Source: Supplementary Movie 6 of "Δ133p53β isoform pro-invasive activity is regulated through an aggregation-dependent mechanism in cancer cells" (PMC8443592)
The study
The authors study Δ133p53β, a short isoform of p53, in cultured human cancer cells and tumours. They examine its physical state in cells, its binding partners, including members of the related p63 family, and its role in cell migration and invasion.

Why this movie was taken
It is one of six movies of MCF-7 human breast cancer cells (mock transfected, or transfected with Δ133p53β, ΔNp63α or ΔNp63γ, or with Δ133p53β plus one of the ΔNp63 isoforms). This one shows cells transfected with ΔNp63α alone, a p63 isoform lacking part of the N-terminal transactivation domain. It is a single-panel, transmitted-light DIC (differential interference contrast) movie in greyscale; no fluorescent marker is shown, so transfected cells cannot be told from untransfected ones. It covers 4 to 20 h after transfection; the methods give one image every 10 min. No clock or scale bar is visible in the frames supplied, and the scale is not stated.

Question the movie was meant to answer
What are the shape, cell-cell contacts and movement of MCF-7 cells after transfection with ΔNp63α, for comparison with the other transfections?

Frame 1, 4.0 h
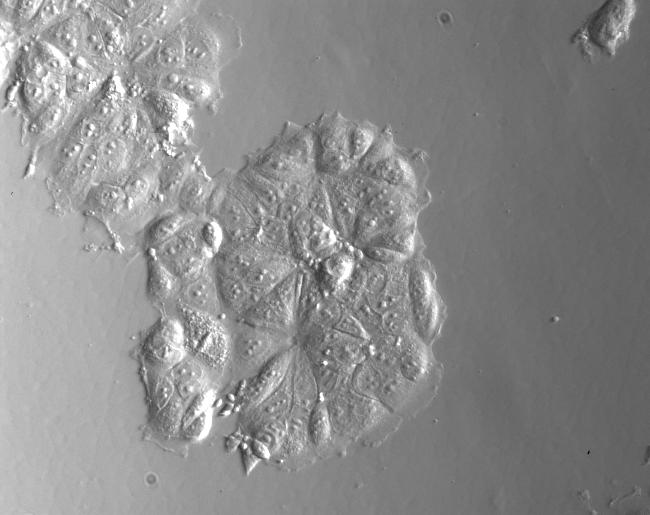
MCF-7 cells are luminal-type breast cancer cells that still behave as an epithelium: in other work, E-cadherin junctions coupled to actin hold them in islands, while cells at the free border push out lamellipodia against that cohesion. Migration therefore depends on how border protrusion and matrix adhesion balance junctional tension. ΔNp63α lacks part of the N-terminal transactivation domain but can still regulate transcription, and its effect on adhesion depends on the cell: in stratified epithelia p63 controls cell-cell and cell-matrix adhesion programmes (PMC6755960), whereas in MDA-MB-468 breast cancer cells induced ΔNp63α weakens adhesion (PMC5057421). The test is whether adding it alone leaves this collective state intact or loosens it. DIC shows neither the protein nor which cells took up plasmid, so any response has to be read across the whole population.

At 4 h, probably early in expression, the cells are cohesive. The central island is a nearly continuous sheet of flattened cells, their nuclei marked by prominent nucleoli. Wedge-shaped cells converge on a shared point within it, a rosette-like arrangement suggesting junctions under tension. Border cells spread thin lamellae onto free substrate, broadest at the lower right, and the scalloped upper edge has small pointed protrusions. A few thicker, rounded cells sit within or on the sheet; their fate is unclear. A narrow bridge of cells links this island to a neighbouring colony, and only one cell is clearly solitary. Movement cannot be judged yet.

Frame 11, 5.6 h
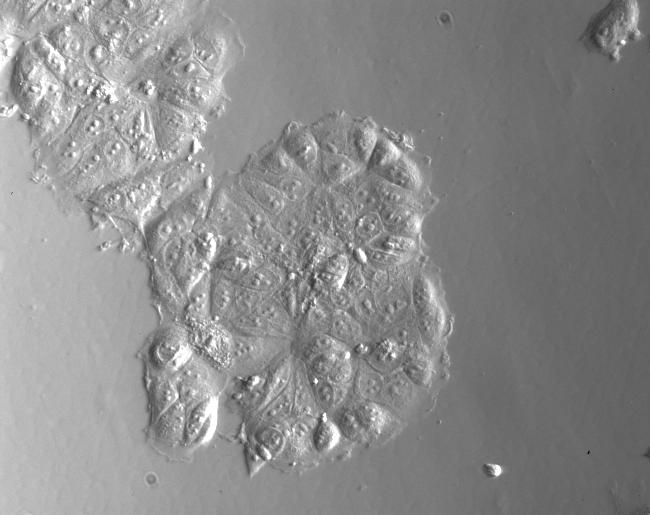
The central island divides a cell and remodels its contacts without dispersing. In its interior, below the middle, a flat cell loses its nucleoli at 4.2 h, rises as a dome by 4.3–4.5 h, shows a bar across it like a metaphase plate at 4.6 h and is two adjoining bodies at 5.0–5.3 h, low again by 5.6 h. Mitosis is very likely, and the neighbours stay apposed throughout.

The island keeps nearly the same outline, although its border cells ruffle and rearrange their small protrusions. Along the upper rim, cells become a fan of narrow wedges with their broad ends outward, consistent with outward traction balanced by pull through cell-cell junctions.

Some of the thick cells whose fate was unclear have flattened. The raised one at the neighbouring colony's edge spreads between about 4.8 and 5.1 h, and the rounded one on the island's left flank becomes irregular at 4.8 h, then lower, probably with renewed matrix adhesion. Elsewhere cells thicken, notably near the lower rim.

The colonies stay connected, and the solitary cell reshapes its edge with little net travel. Cohesion persists, but this movie alone cannot credit it to ΔNp63α.

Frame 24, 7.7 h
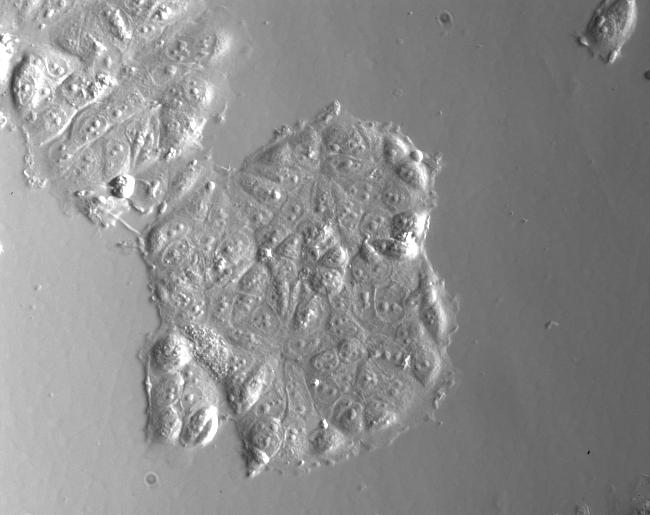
The sheet is now accommodating cell division, and probably cell loss, without coming apart. One interior cell of the central island, left of centre, loses its clear nucleus by 6.3 h, stands as a sphere at 6.6–6.7 h with a bar across it like a metaphase plate, and splits into two unequal-looking bodies at 6.9 h. Both lie low by 7.4 h with neighbours closed around them, so mitosis is very likely; the small bright body left between them is probably debris. The neighbouring colony does the same slightly earlier: a cell rounds at 6.1–6.4 h, is two bodies at 6.6 h and flattens by 6.9 h.

A spread cell in the bridge between colonies behaves differently. It contracts at 6.3 h and is still compact at 7.7 h, tethered by thin strands that are probably retraction fibres. That suggests lost adhesion, perhaps early death. The colonies still touch through neighbouring cells.

Cells at the right margin also contract and thicken from about 7.1 h, beside a notch in the border, while the lower rosette loosens as its members change shape. The solitary cell barely moves. This turnover shows no scattering, and nothing specific to ΔNp63α.

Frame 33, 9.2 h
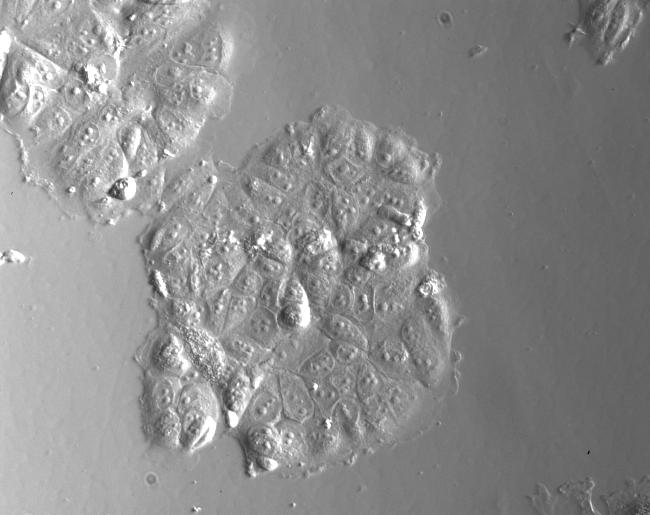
Individual cells are now rounding or contracting while the sheet around them holds, so shape loss stays local and does not become scattering. In the central island's middle, a flat cell thickens and ridges by 8.0–8.2 h, draws into a compact body by 8.8 h and is a smooth, granular sphere at 9.2 h. A tapered neighbour with its own nucleoli lies against it, and the two together look like a teardrop. The absence of nucleoli in the sphere and its smooth outline favour mitotic rounding, driven by cortical actomyosin, over death or extrusion; thin cytoplasm covers the area beside it without a visible hole.

At the right margin, the thick cells near the notch become irregular and granular, and another border cell collapses into a blebbed-looking body between 8.8 and 9.2 h, probably dying. The contracted bridge cell stays round, but its strands disappear by 8.7 h as neighbours spread around it. The colonies remain close, linked by thin lamellae at most.

The neighbouring colony's border extends a broad lamella. The solitary cell now appears as two adjoining bodies by 8.4–9.2 h; a second cell may have entered from the field's edge. Cohesion still dominates.

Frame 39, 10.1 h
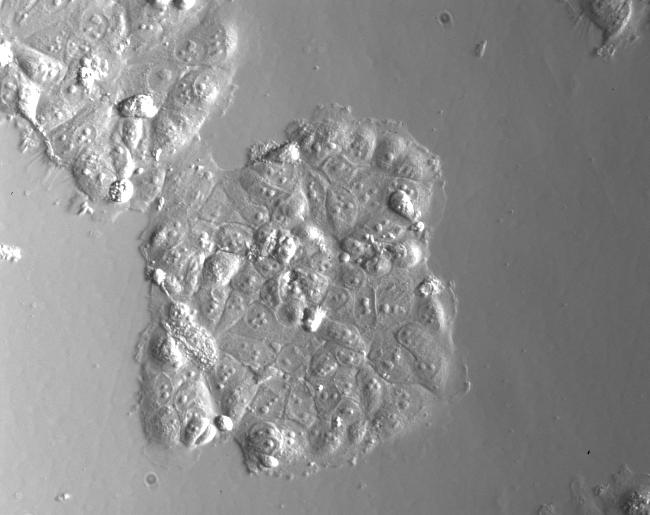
Retraction now outpaces spreading at several free edges, while the central island keeps dividing within an intact sheet. From 9.7 h, border cells on its upper left flank pull inward, leaving a straight edge with fine retraction fibres, and one stands as a thick wedge by 10.1 h. The outer flank of the neighbouring colony also draws into a taut, fibre-fringed strand between 10.0 and 10.1 h, and an isolated cell contracts. Actomyosin tension probably exceeds matrix adhesion here; the two colonies remain linked by flat cells.

Inside the sheet, the rounded cell keeps its shape until 9.8 h and splits into two similar bodies at 10.0 h. One is already sinking back at 10.1 h while the other stays bright and irregular. After about an hour of rounding, cytokinesis is the likeliest reading. A cell just above the centre also loses its nucleoli by 9.5 h, bulges at 9.7–10.0 h and becomes two lower bodies at 10.1 h, so it is probably dividing too.

A cell in the neighbouring colony, by contrast, thickens abruptly by 9.3 h and stays compact, suggesting lost adhesion. None of this can be assigned to ΔNp63α.

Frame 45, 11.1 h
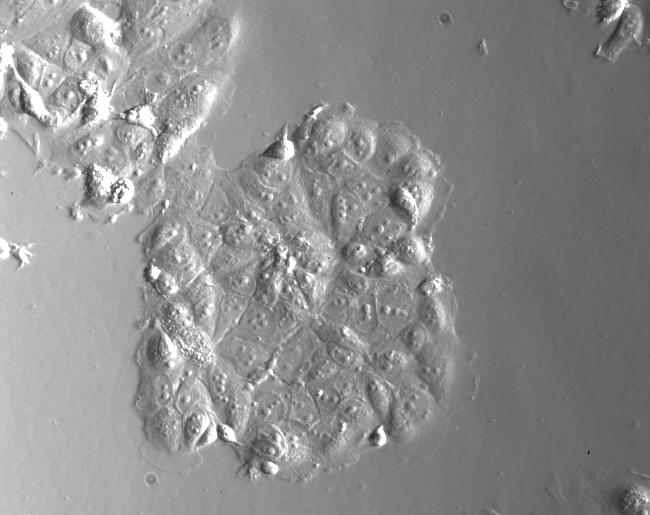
The sheet is adding cells and closing around them while other cells contract. Left of the central island's middle, a thickened cell rounds into a smooth ovoid at 10.3 h, becomes two paired bodies at 10.5 h, then sinks back to sheet height by 10.8–11.1 h. This is almost certainly cytokinesis followed by daughter respreading, and the neighbours show no gap. The pair that separated at 10.0 h likewise flattens into the sheet by 10.6 h, leaving no lasting corpse, as daughters would.

Just above, a raised cell gives way by 10.5 h to ruffled wedges converging on one point, probably neighbours drawn inward by junctional actomyosin; extrusion remains possible.

The neighbouring colony loses more ground. At its tip, a spread cell collapses between 10.1 and 10.3 h, abandoning a crescent of membrane, and stays granular, suggesting lost adhesion or death. Its taut flank strand sweeps inward after 10.5 h and gathers into a contracted, granular cell by 10.9 h, as if tension had torn the edge from the matrix. The wedge on the island's upper left flank becomes smooth and compact, and a lower-rim cell contracts after about 10.6 h. Neither detaches, so cohesion persists.

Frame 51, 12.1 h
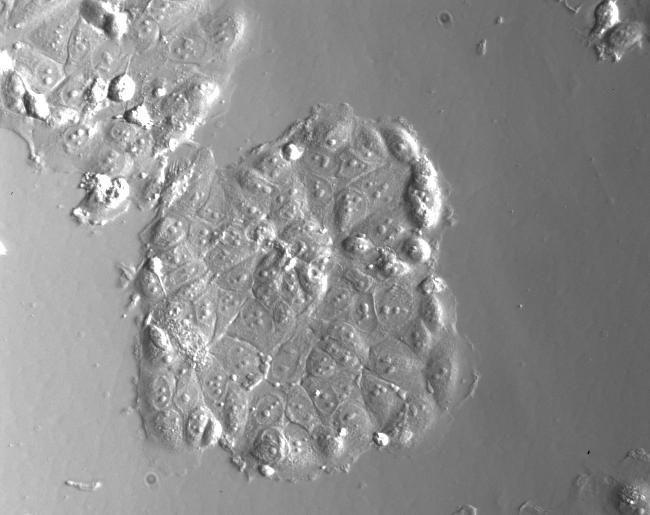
Contractile tension is now reshaping the central island's border collectively. Several neighbouring cells along its upper right side thicken from about 11.8 h and by 12.1 h form a smooth raised band, with the thin lamella outside them largely withdrawn. Such coordinated shortening suggests actomyosin coupled through junctions, possibly a border cable, but DIC cannot show one.

On the upper left flank, the compact wedge rounds by 11.4–11.6 h and stays a sphere, while neighbours spread past it and fill the notch it occupied. This looks like early extrusion with the sheet resealing, though mitotic rounding is possible.

In the neighbouring colony, a spiky, granular cell smooths by 11.4 h and then rounds, tethered by one thin strand. Another thick cell rounds and becomes two bodies by 11.9 h, probably dividing. The flat cells bridging the colonies ruffle and wrinkle, and their contact narrows without clearly breaking. Cohesion still holds.

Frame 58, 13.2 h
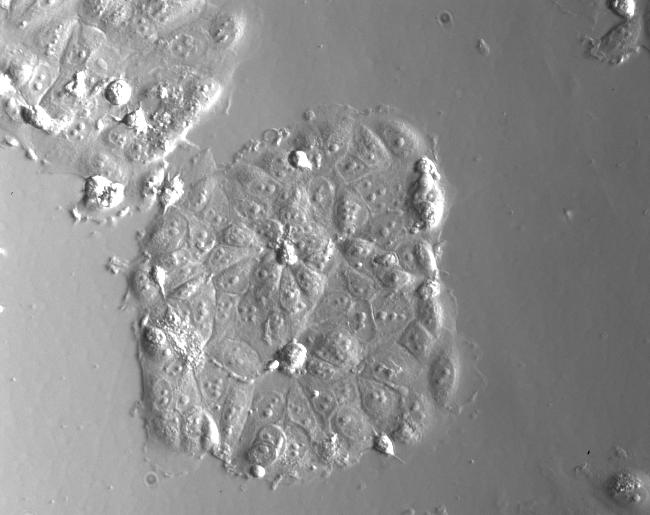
The central island is tightening around contracting cells without opening. In its middle, narrow wedges now converge in a clear rosette on one compact raised body, which strengthens the case for extrusion, with neighbours probably drawing in through junctional actomyosin. Below it, another cell abruptly becomes a granular mound between 13.1 and 13.2 h; its fate is open.

The upper-right border is less collective than I suggested. Its uppermost cell flattens and spreads a lamella, and the round cell lower down becomes a wedge by 12.7 h, while only the cells between stay compact. This weakens the case for a continuous border cable.

The wrinkled bridge cells shrink into granular bodies by 12.9 h, yet contact between the colonies persists around them. The upper-left sphere turns irregular from about 12.7 h without dividing, favouring death or extrusion over mitosis. The neighbouring colony's sphere stays round and undivided. Cells are lost locally, but none visibly scatter.

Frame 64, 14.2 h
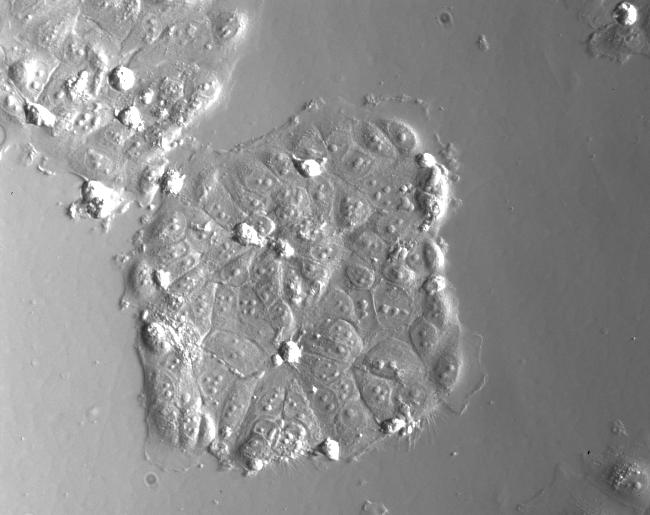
Contraction is spreading through the central island's rosette while the sheet keeps its junctions. One of the wedges facing the compact body thickens from 13.5 h, is a bright teardrop by 13.9 h and is rough-surfaced by 14.2 h. The wedges below it broaden and the rosette loosens, so closure around the first body is incomplete. The lower granular mound shrinks to a small spiky body, with neighbours' boundaries now converging on it. That favours death and extrusion over division.

Protrusion and retraction coexist at the border. By 14.0 h, thin cytoplasm fills the angle between the two colonies behind a smooth concave edge, strengthening their contact; such an arc suggests tension, perhaps an actin cable. The upper-right lamella stays spread, with its edge ruffling in place. At the lower right, one corner cell pulls back onto retraction fibres after 14.0 h, while the lamella next to it remains out.

The neighbouring colony's sphere remains undivided after about two hours, making ordinary mitosis unlikely. The solitary cell at the lower right, which has crept in from the field's corner since about 11 h, has moved roughly one rounded-cell width behind a broad, thin lamella. Slow individual crawling is therefore possible here.

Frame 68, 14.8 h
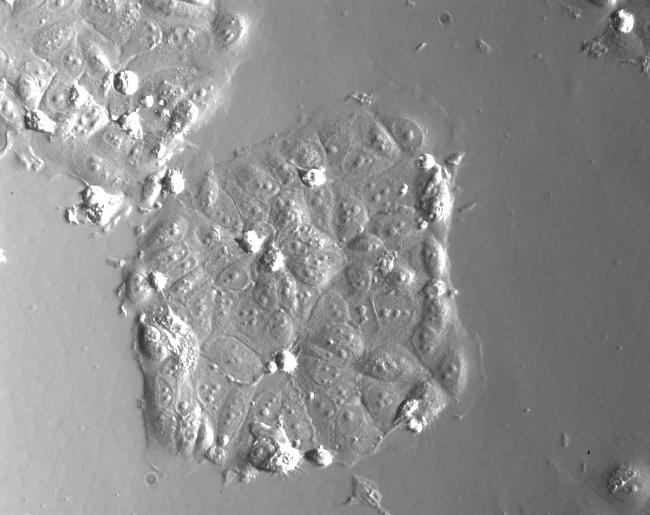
Tension is redistributing within the central island: cells contract sharply at its lower rim while the interior relaxes. A granular group there bubbles by 14.3 h, gathers into a bright cluster by 14.5–14.7 h and stands as a raised mound with a ruffled extension at 14.8 h. Actomyosin contraction with blebbing is likely, perhaps early death. A rounded cell with a visible nucleus seems wrapped by the mass; cell-in-cell engulfment is possible, but DIC cannot separate that from overlap.

Above the small spiky body, the seam that converged on it disappears as neighbouring cells broaden into rounded shapes. The body stays attached over a closed sheet, so if it is being extruded it has not yet been released.

At the lower-right corner, the contracted cell is drawn along the rim as the adjoining edge straightens, suggesting border tension. Free cells keep probing: the lower-right solitary cell still holds its thin lamella, and a process from a cell beyond the lower edge of the field fans out at 14.5 h and reaches close to the island's rim by 14.8 h. In the neighbouring colony, some raised cells flatten again, but its sphere persists. No island cell visibly scatters.

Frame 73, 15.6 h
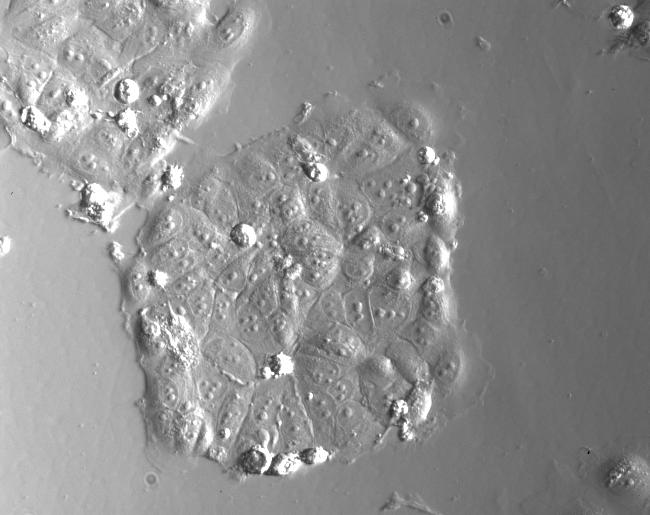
The central island divides a cell within its junctional network. Near its lower-right rim, a flat, elongated cell thickens at 15.0 h, stands raised at 15.2–15.3 h, separates into two bodies by 15.5 h and has nearly returned to sheet height by 15.6 h. This is probably mitosis: cortical tension rounds the cell, cytokinesis splits it, and the daughters quickly respread. Neighbours show no gap.

At the lower rim, the ruffled mass withdraws its extension and resolves into separate rounded bodies lined up along the edge. The cell that seemed wrapped now sits beside the others, so overlap looks likelier than the engulfment I raised. Flat wedges behind them still converge on the small spiky body, which remains attached.

In the middle, the first compact body becomes a smooth sphere while its neighbour dwindles to a low granular cluster, possibly a dying remnant. The lower-right corner cell contracts after 15.3 h as a thin lamella reaches past it. Below the island, the process that had come close to the rim thins to a strand by 15.2 h and draws back to the field's edge by 15.6 h, so its protrusion was exploratory. Cohesion holds.

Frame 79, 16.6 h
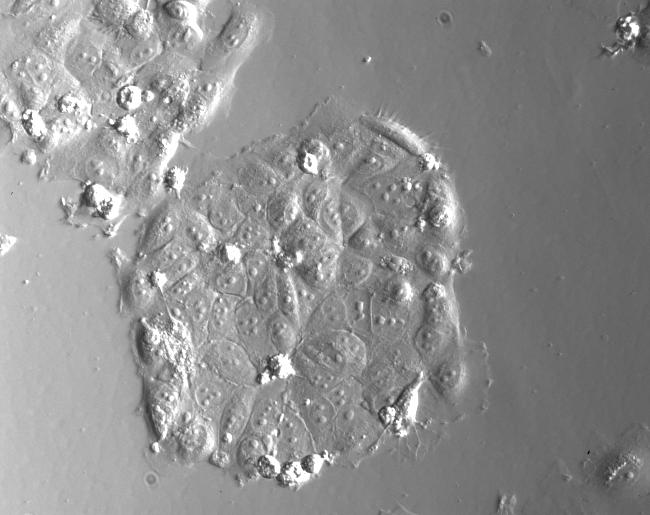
The border is retracting at some points and holding its protrusions at others while the island's junctions stay closed. At the upper-right corner, a lamella reaches outward until about 16.0 h, then withdraws; by 16.3 h its cell is a thick curved ridge along the edge, fringed with fine retraction fibres. Actomyosin tension has probably overcome matrix adhesion there. The lower-right lamella behaves differently: its ruffled edge stays out through 16.6 h. Only beside it, at the corner, does the contracted cell draw into a tethered spindle with strands and membrane left in front. At the lower left, a border cell tapers similarly.

Inside, the smooth sphere in the middle turns irregular by 15.8 h and shrinks to a small bright cluster without dividing, so death and extrusion now look much likelier than mitosis. Its neighbours stay joined beneath it. The recent daughters near the lower-right rim lie flat by 15.8 h, supporting division.

The lower-rim bodies and small spiky body remain attached. The neighbouring colony's sphere persists, now beside a smaller body, probably a bleb or fragment. No cell visibly scatters.

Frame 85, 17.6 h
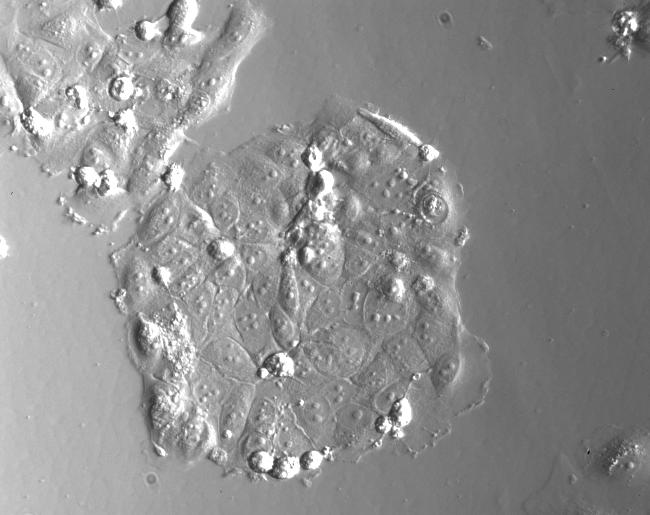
A cluster of divisions passes through the upper middle of the central island without opening the sheet. A cell beneath the border ridge rounds by 16.9 h beside another that is already a smooth sphere with a bar like a metaphase plate, and a third on the left rounds by 17.1 h. The sphere is two bodies at 17.4 h, the left cell two ovals at 17.4 h, and the cell beneath the ridge apparently a low pair at 17.6 h. Division is very likely for the sphere and probable for the others, so the near-synchrony need not mean shared contraction. Cytoplasm between them instead gathers into a bright mass by 17.3 h and a chain of blebbed bodies by 17.6 h, probably a dying or extruding cell squeezed among them.

At the right border, a granular body becomes visible inside a clear round space within a flat cell at 17.4–17.6 h; engulfment or a large vacuole is possible. At the lower right, the lamella still spreads past the tethered spindle, which rounds up by 17.6 h. The thick right-margin cells also flatten.

The small spiky body and lower-rim bodies become smoother but stay attached. The colonies remain in contact, and no cell visibly scatters.

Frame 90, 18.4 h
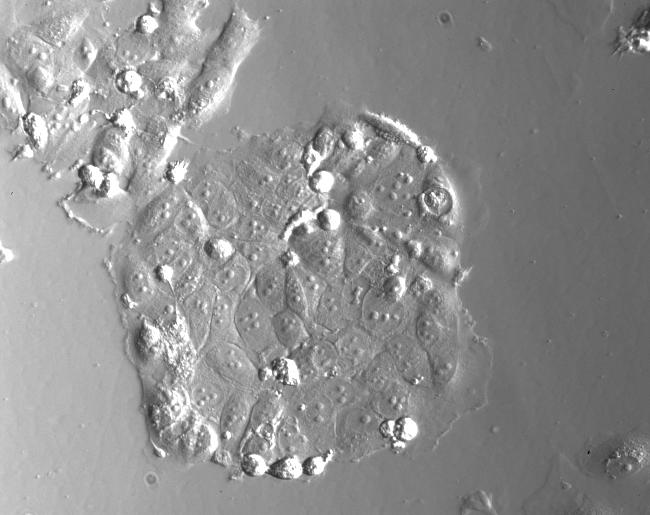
The central island keeps dividing and shedding cells while the sheet stays closed around them. In its upper middle, the curved body of the blebbed chain rounds into a smooth sphere by 17.9 h, trailing a thin strand to the body above; it does not divide, so loosened adhesion with extrusion or death remains likely. The bright mass below gathers into a ruffled crescent capping a domed cell that lacks nucleoli at 17.9–18.2 h. By 18.4 h the dome is gone and a smooth sphere stands at the crescent's end, with a smaller body under the crescent. Cytokinesis with one daughter partly hidden is probable, though rounding alone cannot be excluded.

Below, the narrow wedges shorten and broaden as their neighbours round out, suggesting local tension has eased. The lower-right lamella persists, although the rounded spindle loses its long tether. The right-border enclosure keeps its granular body.

The neighbouring colony looks more strained: its flank cell narrows into a thick ridge and fibres bridge thinned areas, while a tall raised cell flattens by 18.4 h. At its tip, another cell rises into an oval dome. No cell visibly scatters.

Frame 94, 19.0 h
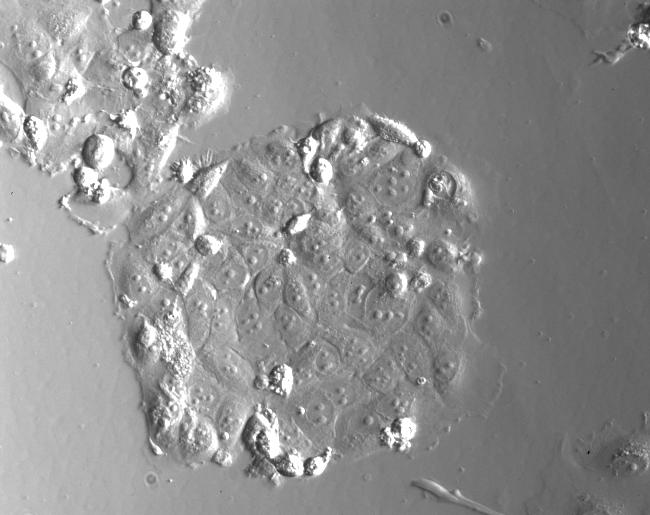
Contraction now dominates the facing edges of the two colonies. The neighbouring colony's strained flank cell loses its outer hold between 18.5 and 18.7 h, recoils and becomes a granular, blebbed-looking mound by 19.0 h. Actomyosin tension probably overcame matrix adhesion; early death is possible. Opposite it, a flat border cell of the central island thickens into a wedge, leaving a fan of retraction fibres, yet stays joined to its neighbours. The colonies remain connected through thin cytoplasm. At the neighbouring colony's tip, the domed cell rounds into a large, smooth sphere at 18.5–19.0 h, probably in mitosis.

In the island's upper middle, the sphere at the crescent's end sinks into the sheet by 18.7 h, as a respreading daughter would, so extrusion looks unlikely for that cell. The ruffled crescent meanwhile shortens into a compact spindle, and the first sphere persists. At the lower rim, a cell behind the lined-up bodies contracts after 18.7 h and bunches against them.

Below the island, a process again reaches into view from the field's edge and becomes an elongated spindle by 19.0 h. It shows individual motility, but its origin is unseen, so it does not show scattering from these islands.

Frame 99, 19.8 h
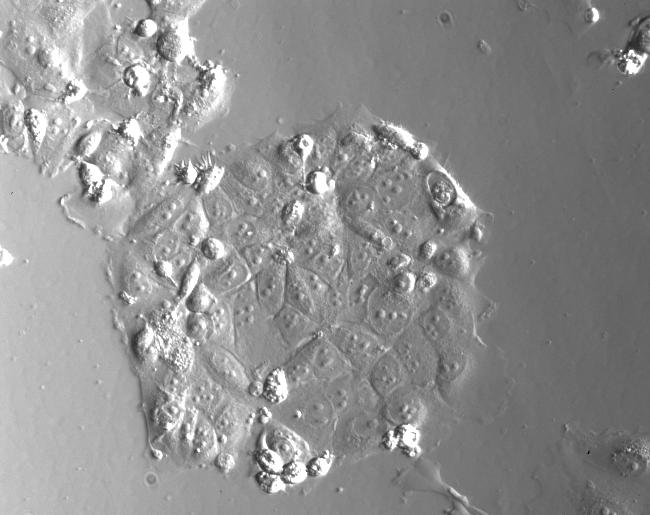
Both colonies end the movie still dividing. On the central island's left side, a flat cell thickens by 19.4 h, stands as a smooth ovoid at 19.5–19.7 h and is two adjoining bodies by 19.8 h, most likely mitosis with cytokinesis just completed and neighbours still joined around it. At the neighbouring colony's tip, the large sphere splits into two bodies at 19.2 h, which flatten into low cells by 19.7–19.8 h. That colony's long-lived sphere is a different cell: it stays round, granular and undivided, so arrest or death remains likely for it.

In the island's upper middle, the compact spindle shortens to a granular body, while the first sphere persists. At the upper-right border, the flat edge beside the enclosure draws in, with retraction fibres at 19.7 h and a taut, thickened rim at 19.8 h, consistent with renewed actomyosin tension. The wedge facing the neighbouring colony rounds up on retraction fibres, and the lower-rim mass shortens into clustered round bodies.

The spindle below fans out a broad lamella toward the island, so its movement is approach, not scattering. Across 16 h cohesion holds, but attributing that to ΔNp63α requires the mock control.

